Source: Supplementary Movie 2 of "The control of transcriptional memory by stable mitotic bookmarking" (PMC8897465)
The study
The authors work with early Drosophila embryos, whose nuclei divide rapidly and in synchrony in a shared cytoplasm. They study GAF (GAGA factor), a transcription factor that binds GA-repeat DNA, and ask how it behaves in the nucleus through the cell cycle and whether it affects transcription after mitosis.

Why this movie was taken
It is part of the basic description of where GAF sits in living nuclei. The embryo carries GAF tagged with GFP at its own gene, plus His2Av-mRFP (a histone marker); only GAF-GFP is shown. The colours are a heatmap of GAF-GFP intensity, dark for low and white for high. Two panels show the same field at two depths: top, a projection of six confocal planes at the apical side of the nuclei; bottom, six planes at the basal side. No treatment. The methods give planes 1 µm apart and 9.5 s per stack; the printed clock fits about 10 s per frame, running from 0 to about 7 min 40 s. The exact nuclear cycle is not stated for this movie. Scale bar 5 µm.

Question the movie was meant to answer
How is GAF distributed within nuclei at these two depths, and does this change over time?

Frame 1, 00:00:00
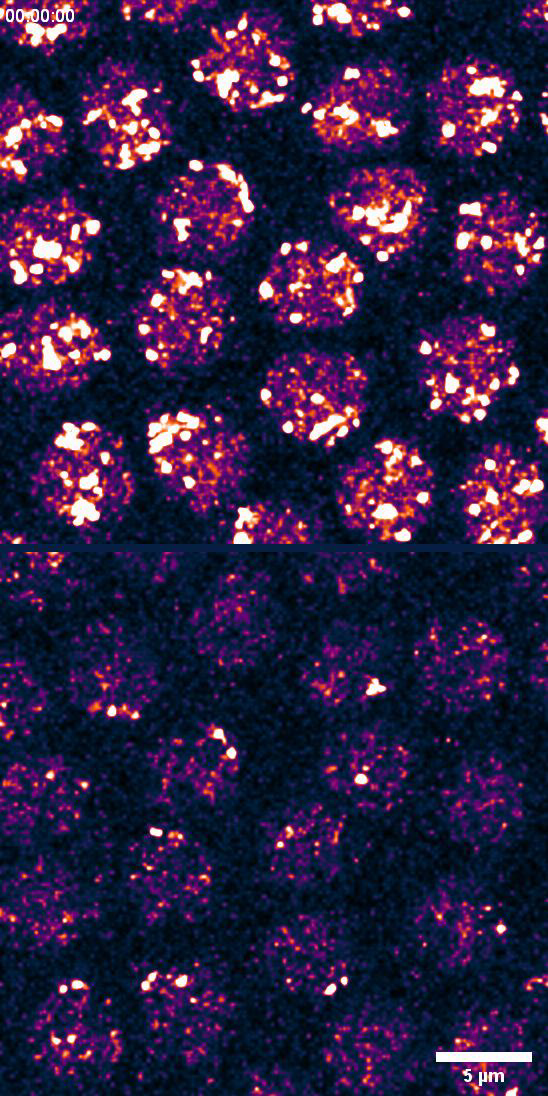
These nuclei share one cytoplasm beneath the surface of the early Drosophila embryo, and each holds GAF-GFP in two pools. GAF recognises GA-rich DNA: scattered sites at euchromatic promoters and enhancers, where it helps open chromatin, and long GA-repeat satellite arrays, which pack many binding sites together, largely in pericentromeric heterochromatin. Early fly nuclei are also polarised. In other work, chromosomes keep the Rabl arrangement left by anaphase, with centromeres and nearby heterochromatin apical and arms extending basally. Comparing two depths therefore asks whether GAF follows that chromosome layout, and the time series asks whether its pattern is stable.

The nuclei are in interphase: GAF is concentrated within rounded nuclei about 5 µm across, well above the cytoplasm, and no condensed chromosomes or paired daughter sets are visible. Apically, each nucleus carries several large, saturated GAF foci, many near its edge and some merged, over a fine speckle of weaker sites. Basally, the same nuclei show mostly the speckle, with only a few bright foci. The large foci are probably GAF on clustered satellite repeats, and the speckle GAF on euchromatin plus unbound protein, although no heterochromatin marker is shown. Signal loss with depth may dim the basal panel, but would not readily explain why so few discrete foci remain there.

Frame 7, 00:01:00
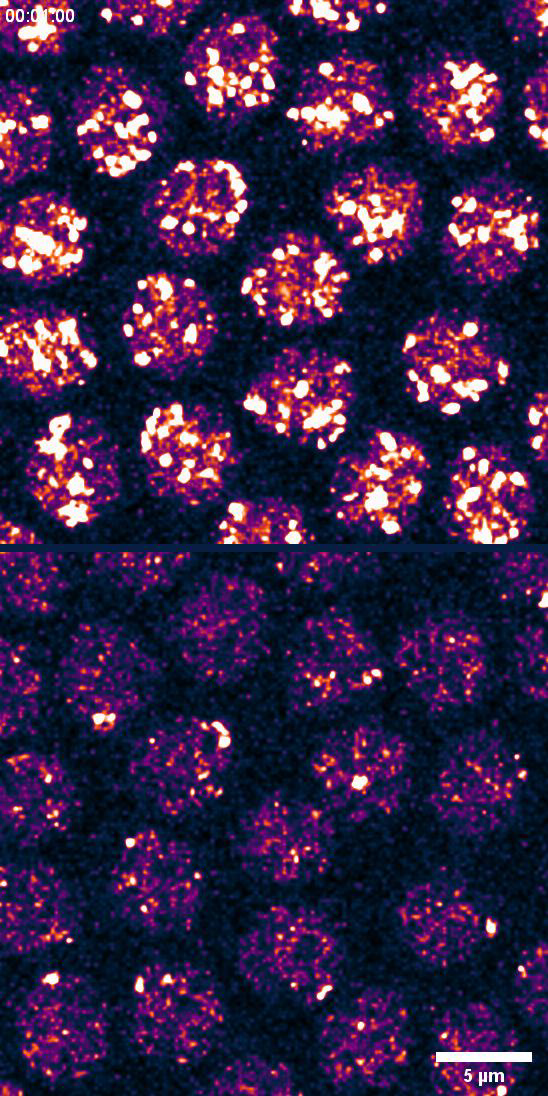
GAF accumulates in these interphase nuclei during this minute while keeping its apical bias. The finer GAF speckle brightens at both depths in nearly every nucleus, and the bright apical foci spread over more of the nucleus. The cytoplasm between nuclei does not brighten with them, so GAF is probably still being imported rather than the whole image becoming brighter. The large foci remain crowded apically, while the basal half holds speckle and a few foci.

Within each nucleus the apical foci jostle, touch and separate between successive stacks, yet most clusters keep their sector. That fits GAF on DNA arrays whose chromatin moves locally but stays confined, probably by chromosome attachment and crowding. Individual GAF molecules could still exchange, which these images cannot show.

The most lasting basal foci sit near the nuclear edge, and several lie beneath an apical edge cluster. They are probably the deeper ends of heterochromatic clusters, or light from them spilling into deeper planes, rather than a separate basal population. The nuclei drift sideways together by about half a micrometre, as expected in a shared cytoplasm. Nothing indicates chromosome condensation or GAF release.

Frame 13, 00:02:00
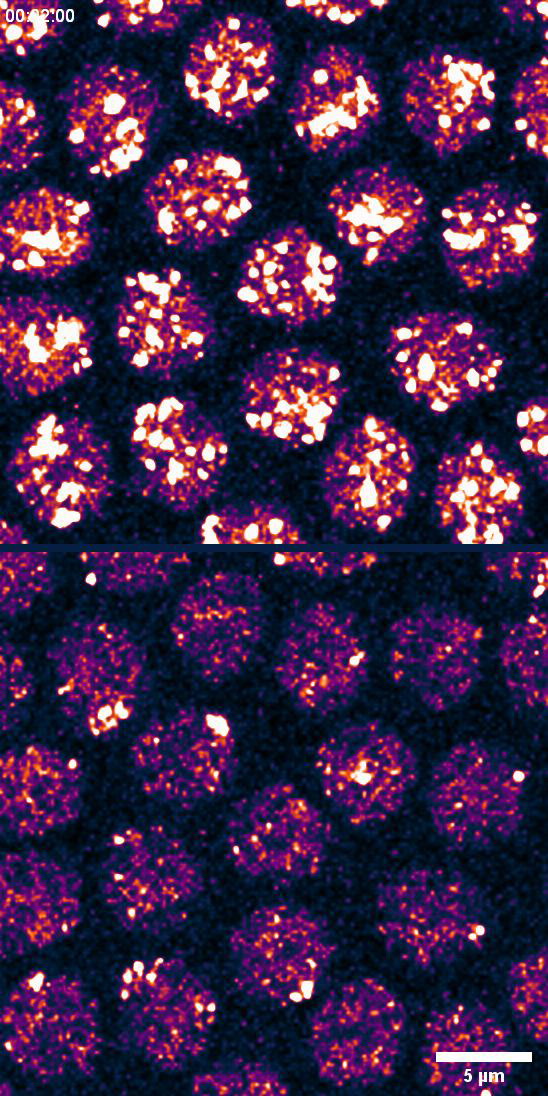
GAF continues to build up in the nuclei through the second minute of interphase. The basal speckle brightens in every nucleus followed, the apical speckle brightens too, and the cytoplasm between nuclei darkens a little. A rise inside nuclei at both depths with a fall outside fits continued nuclear import better than a simple change in depth. The apical bias holds.

Individual foci still touch and part, but the larger groupings last: one nucleus keeps a cluster at each of two opposite edges, and its neighbour keeps an arc along one edge while foci further inside rearrange. GAF foci therefore seem to shift locally within a stable chromosome layout, as expected if they sit on satellite arrays held by centromere-proximal chromatin.

Basally, bright foci grow in most nuclei: in two, one or two edge foci become a larger group beneath an apical cluster, while a few nuclei still hold almost none. Higher GAF occupancy could make existing arrays brighter, and small tilts of nuclei could also carry arrays across the boundary between the two depths. Foci and speckle brighten together, so nothing suggests that GAF is moving from one pool to the other.

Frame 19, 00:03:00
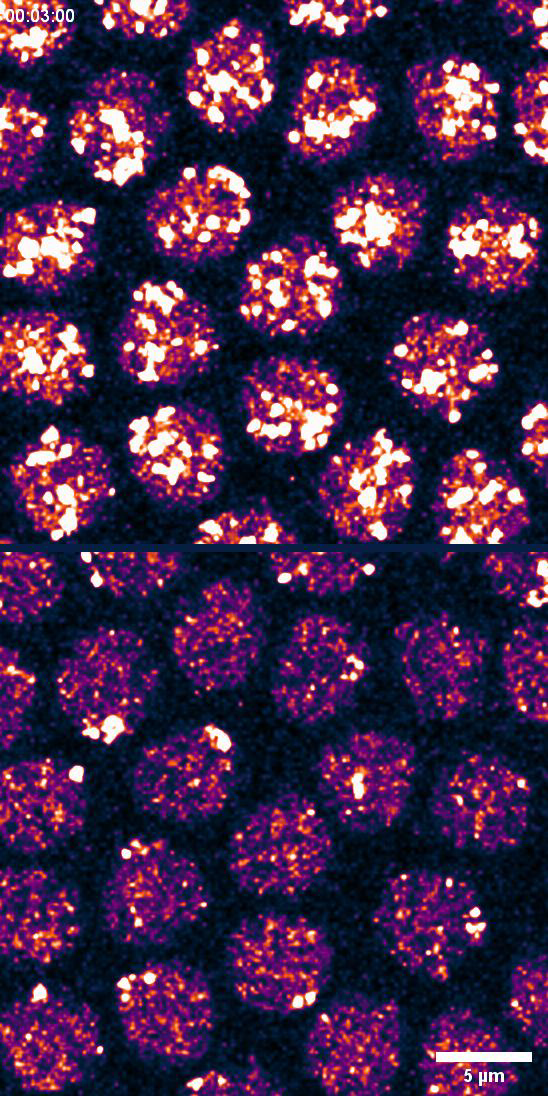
GAF keeps accumulating during the third minute of interphase, though more slowly in the basal half: speckle brightens modestly at both depths in nearly all nuclei, and the cytoplasm dims slightly. Import is probably still outpacing loss. The apical bias is unchanged, so the layout outlasts the jostling of individual foci.

In one nucleus, the foci along an apical edge draw into a more continuous arc that keeps its sector, while foci further inside rearrange. Arrays against the envelope may be more constrained than interior ones, though closely packed foci can also blur together, the more so as they brighten.

On top of this slow rise, bright basal foci differ between nuclei: edge foci strengthen in some, while a neighbour's focus fades and another loses foci from one side. One basal focus lies well inside its nucleus, flickering but lasting, beneath a central apical cluster. Basal foci are therefore probably the deeper parts of apical clusters, or their spilled light, and need not lie along the envelope. There is no sign of condensation or GAF release.

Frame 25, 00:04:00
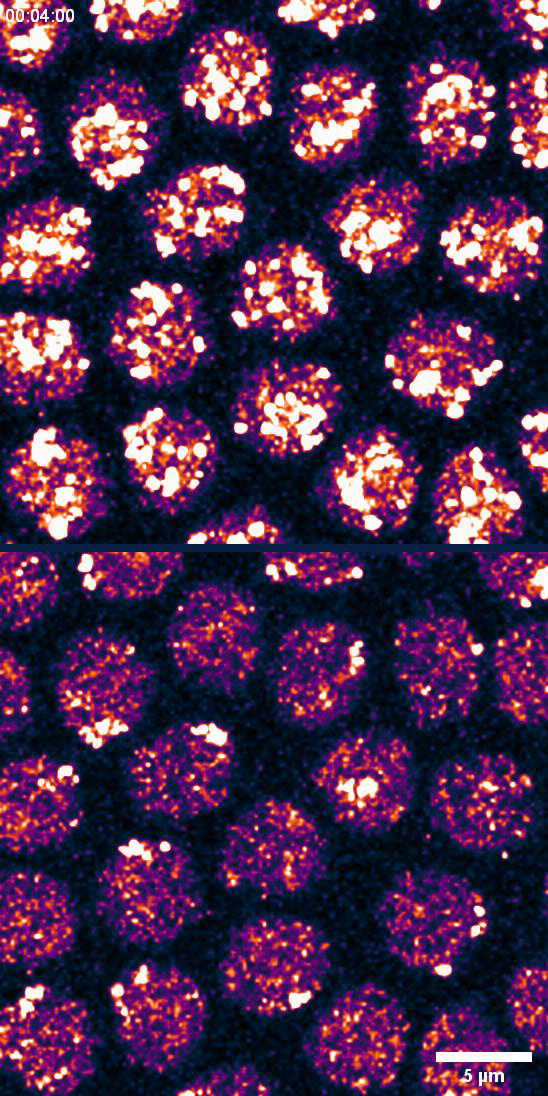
GAF rises further in the fourth minute of interphase. Bright apical foci cover more of nearly every nucleus, speckle brightens slightly at both depths, and basal foci enlarge in most nuclei. The nuclei are about 5 µm across, with nearest neighbours about 6 µm apart, and number about 24 per 1,000 µm². Other work found about 26 per 1,000 µm² after the last shared division [PMC5374399], so this is probably cycle 14, and its interphase lasts more than an hour [PMC5963817]. The GAF rise fits, because GAF concentration climbs sharply in cycle 14 in other work [PMC12268169].

Apically, one nucleus keeps its arc of GAF along the same edge all minute, while its inner foci line up, part and regroup. A neighbour keeps its edge cluster while the foci across the nucleus respace. This is consistent with unequal constraint, with envelope-associated arrays perhaps held more tightly than interior ones.

Basally, one nucleus gains an edge focus midway through the minute and keeps it, while the central focus in another flickers, then ends as a broader group under its apical cluster. Added GAF on existing arrays and small shifts of arrays in depth could both contribute.

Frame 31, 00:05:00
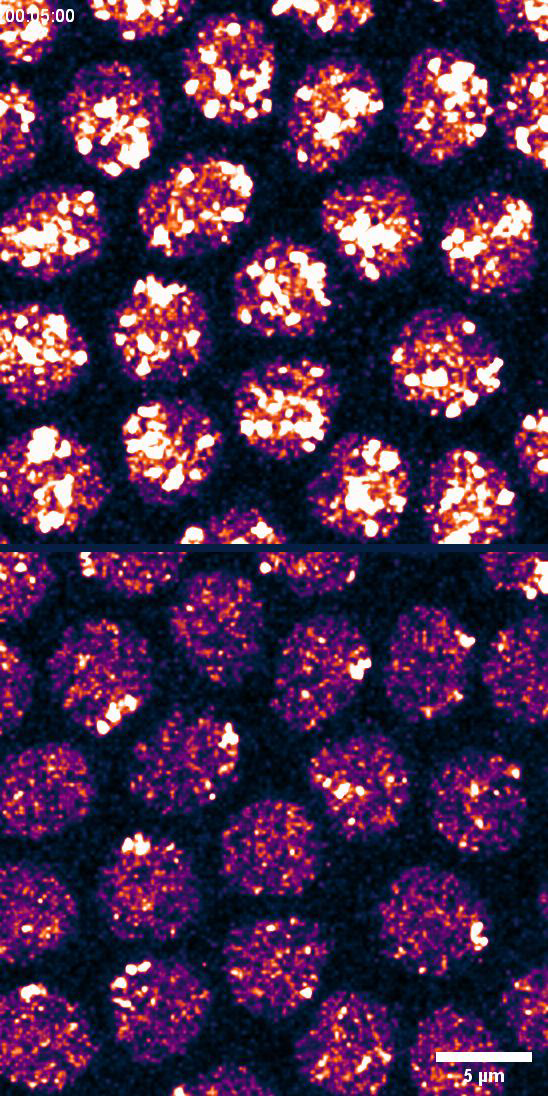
GAF's build-up slows in the fifth minute of interphase, and its two-layer layout persists. Bright apical area and basal speckle end the minute close to where they began, with the cytoplasm still slightly darker, so nuclear GAF may be nearing a balance between import and loss. One nucleus again keeps its apical edge arc while its inner foci join and part, and a neighbour keeps its cap of GAF along one side. Such persistence fits satellite arrays held in place by their chromosomes.

Basally, GAF speckle and foci dim together in most nuclei within the first 10 seconds and then largely recover. A change shared so widely and so fast is probably a small movement in depth, of the nuclear layer or the focus, rather than GAF leaving DNA. One nucleus loses its edge focus at this dip but regains it about 20 seconds later.

Other basal changes are local: a central group loosens into smaller spots spread toward one side, although its apical cluster remains large, and small foci appear late in another nucleus. These favour individual arrays also moving slightly in depth, though intensity saturation could hide modest binding changes.

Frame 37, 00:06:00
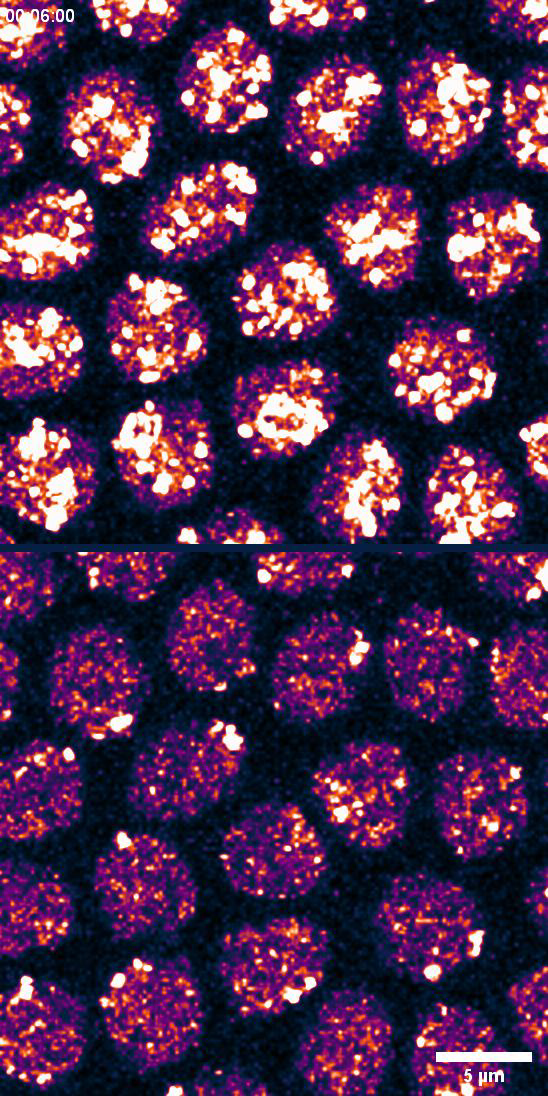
GAF keeps its apical bias through the sixth minute, and its build-up stays slow: apical speckle brightens a little more, while the basal speckle rises slightly and slips back at the end. The large foci continue to rearrange locally. One nucleus holds its apical edge cluster throughout as inner foci regroup, and a neighbour keeps its cap on the same side, again consistent with satellite arrays confined by their chromosomes. Two apical clusters end the minute as rough rings around GAF-poor centres. Arrays could be packed around a body such as the nucleolus, but the rings are clear only at the end and may be chance arrangements.

Basally, one nucleus's central group brightens mid-minute and then breaks into smaller spots, while another's small edge focus strengthens late. A cap elsewhere swells and then shrinks to about one focus. The group that loosened last minute therefore re-formed and loosened again, so that change was reversible. This favours arrays wavering in depth over lasting GAF loss, and the small dip of speckle and foci over the last 10 seconds suggests that the nuclear layer or the focus also moves slightly. The nuclei show no condensation.

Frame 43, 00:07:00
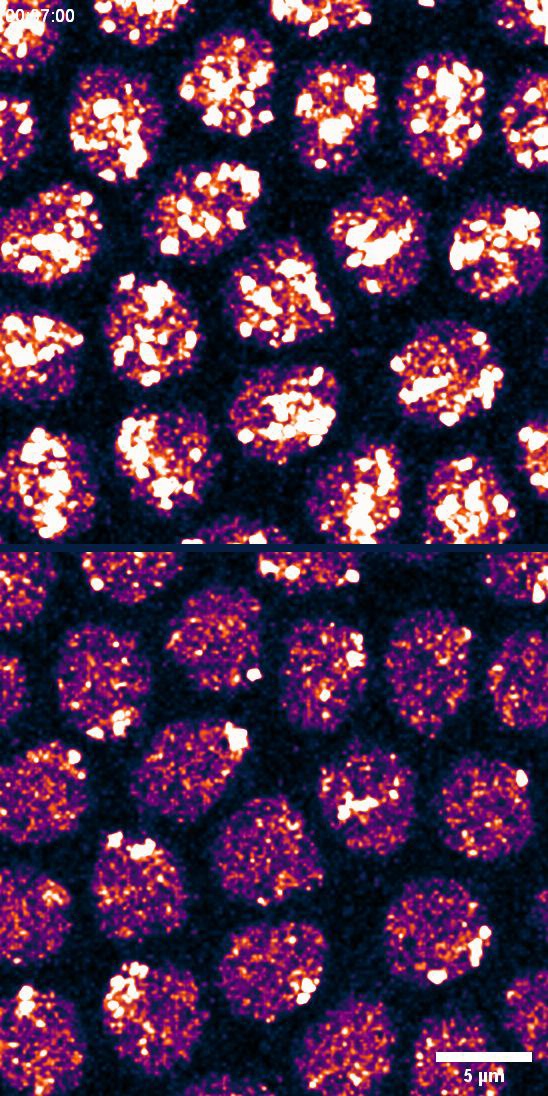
GAF keeps its apical bias through the seventh minute of interphase, but more of it now shows in the basal half of every nucleus followed. The basal speckle is low for the first 20 seconds and then brightens across the field, while the apical speckle hardly changes. A rise this quick and confined to the basal planes is probably a small shared shift in depth, from sinking nuclei or focus, on top of any slow import.

Bright basal foci grow as well. In one nucleus an edge focus becomes a sizeable group over the second half of the minute, while its neighbour goes from one edge focus to several. A third nucleus's scattered central spots gather late into a short bar. These lie beneath apical clusters that remain large, so arrays reaching slightly deeper into the basal planes are likelier than new basal binding sites.

Apically, the two rings I noted lose their clear outline within about 20 seconds, although one cluster still shows gaps later in the minute. That weakens the idea that GAF arrays were packed around a nucleolus; they were probably chance groupings. Cluster sectors otherwise persist, and the nuclei show no condensation or GAF release.

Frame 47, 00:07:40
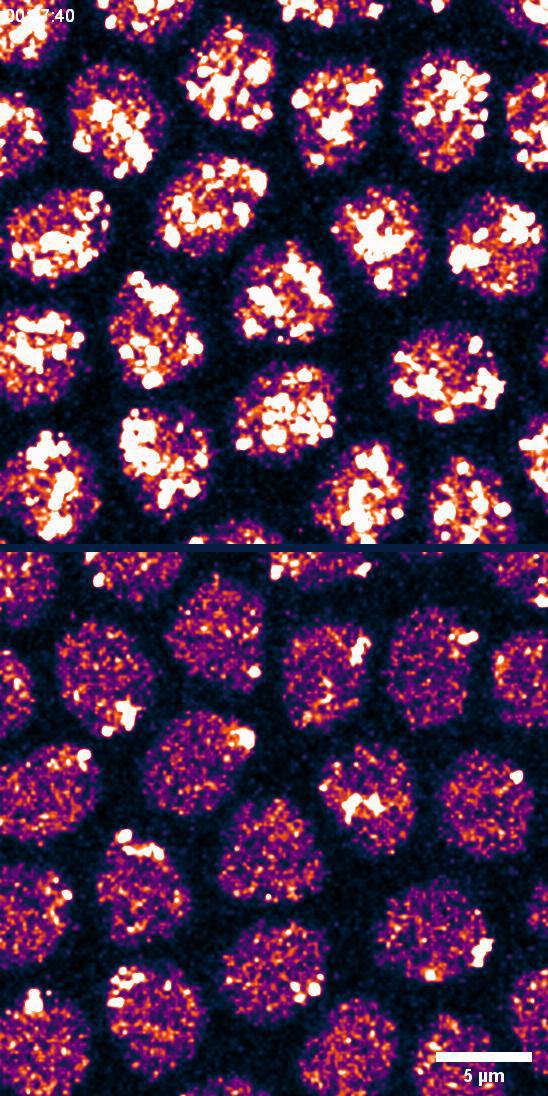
GAF ends the movie in the layout it began with, large foci mainly apical and speckle dominating basally, but at a higher level. Compared with the first frame, nuclei carry brighter speckle at both depths and about twice the bright apical area, and the cytoplasm is darker. The arrangement is therefore stable for almost eight minutes of interphase while the nuclei take up GAF. Apically, one nucleus keeps its hooked arc of GAF along the same edge and a separate focus at its opposite end. In a neighbour, a corner focus joins an adjacent cluster into a band while foci on the far side hold their places. This again fits satellite arrays that move locally but are held by their chromosomes.

Basally, speckle slips back in most nuclei near the end with no matching apical change, which supports small shared shifts in depth. Within that, the group that had grown in one nucleus shrinks to a few foci after about 20 seconds, the central bar in another breaks up and re-forms, and a third gains an edge focus that lasts, so individual arrays probably waver too. Without condensation, the movie cannot show what GAF does at mitosis, and focus persistence says nothing about how long individual molecules stay bound.

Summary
In these interphase nuclei, GAF occupies large apical foci, probably clustered GA-repeat satellite arrays, and a finer speckle at both depths, probably euchromatic sites plus unbound protein. This fits a Rabl layout, with pericentromeric chromatin apical [PMC8116211]. From 00:00 to 07:40 the foci touched, merged and parted while larger groups kept their sectors: one nucleus retained its edge arc throughout, with basal foci in the same sector. Arrays therefore seem locally mobile but held by their chromosomes.

The layout was stable, but the amount of GAF signal was not. Speckle brightened at both depths in every nucleus followed, mostly in the first four minutes, and the bright apical area roughly doubled, from about 2.6 to 5.0 µm² per nucleus. The cytoplasm dimmed over the same time, so nuclear import is the likeliest cause. Brief dips and rises shared by most nuclei but seen only basally, near 04:10, 06:40 and 07:30, are probably small depth shifts. Nuclear density, about 24 per 1,000 µm², points to cycle 14. No nucleus entered mitosis.

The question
The movie answers clearly for distribution: GAF's large foci lie mainly apically, while the basal half has mostly speckle and a few foci, in every frame. At 00:00 the bright area was about 15 times larger apically, and still about 7 times larger at 07:40. A little over half of the late basal focus area lies beneath bright apical foci, against about a third expected by chance, so many basal foci are probably deeper parts of the same clusters or their spilled light. Over time, individual foci rearrange, the apical bias persists, and nuclear GAF rises and then levels off. Saturation and small depth shifts prevent an exact figure for the rise. Other nuclear stages are not seen, and focus persistence does not measure how long GAF molecules stay bound.

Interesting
1. Nuclei gain GAF while the cytoplasm loses it. The study's Supplementary Movie 1, projected through whole nuclei, shows the same rise and cytoplasmic dimming in successive interphases, which a depth shift would not readily explain, and other work found GAF concentration climbing sharply in cycle 14 [PMC12268169]. Confidence is high for the rise, moderate for import. Unsaturated whole-nucleus intensities, timed from anaphase and compared with His2Av-mRFP, would measure it.

2. Apical foci become broader and fewer separate groups remain, even when the same fraction of each nucleus is compared over time. Satellite arrays may be coalescing as heterochromatin matures in cycle 14, or extra GAF may simply enlarge crowded, saturated spots. Confidence is low to moderate. Tracking foci in 3D with labelled AAGAG satellite and HP1a would test it.

3. Several nuclei keep basal edge foci in the same sector from 00:00 to 07:40, while neighbours have few. Those nuclei probably hold particular arrays deeper along the envelope and rotate little. Confidence is high for persistence, low for array identity. Chromosome-specific satellite FISH with lamin staining could identify the arrays; live lamin and locus labels could test tethering.

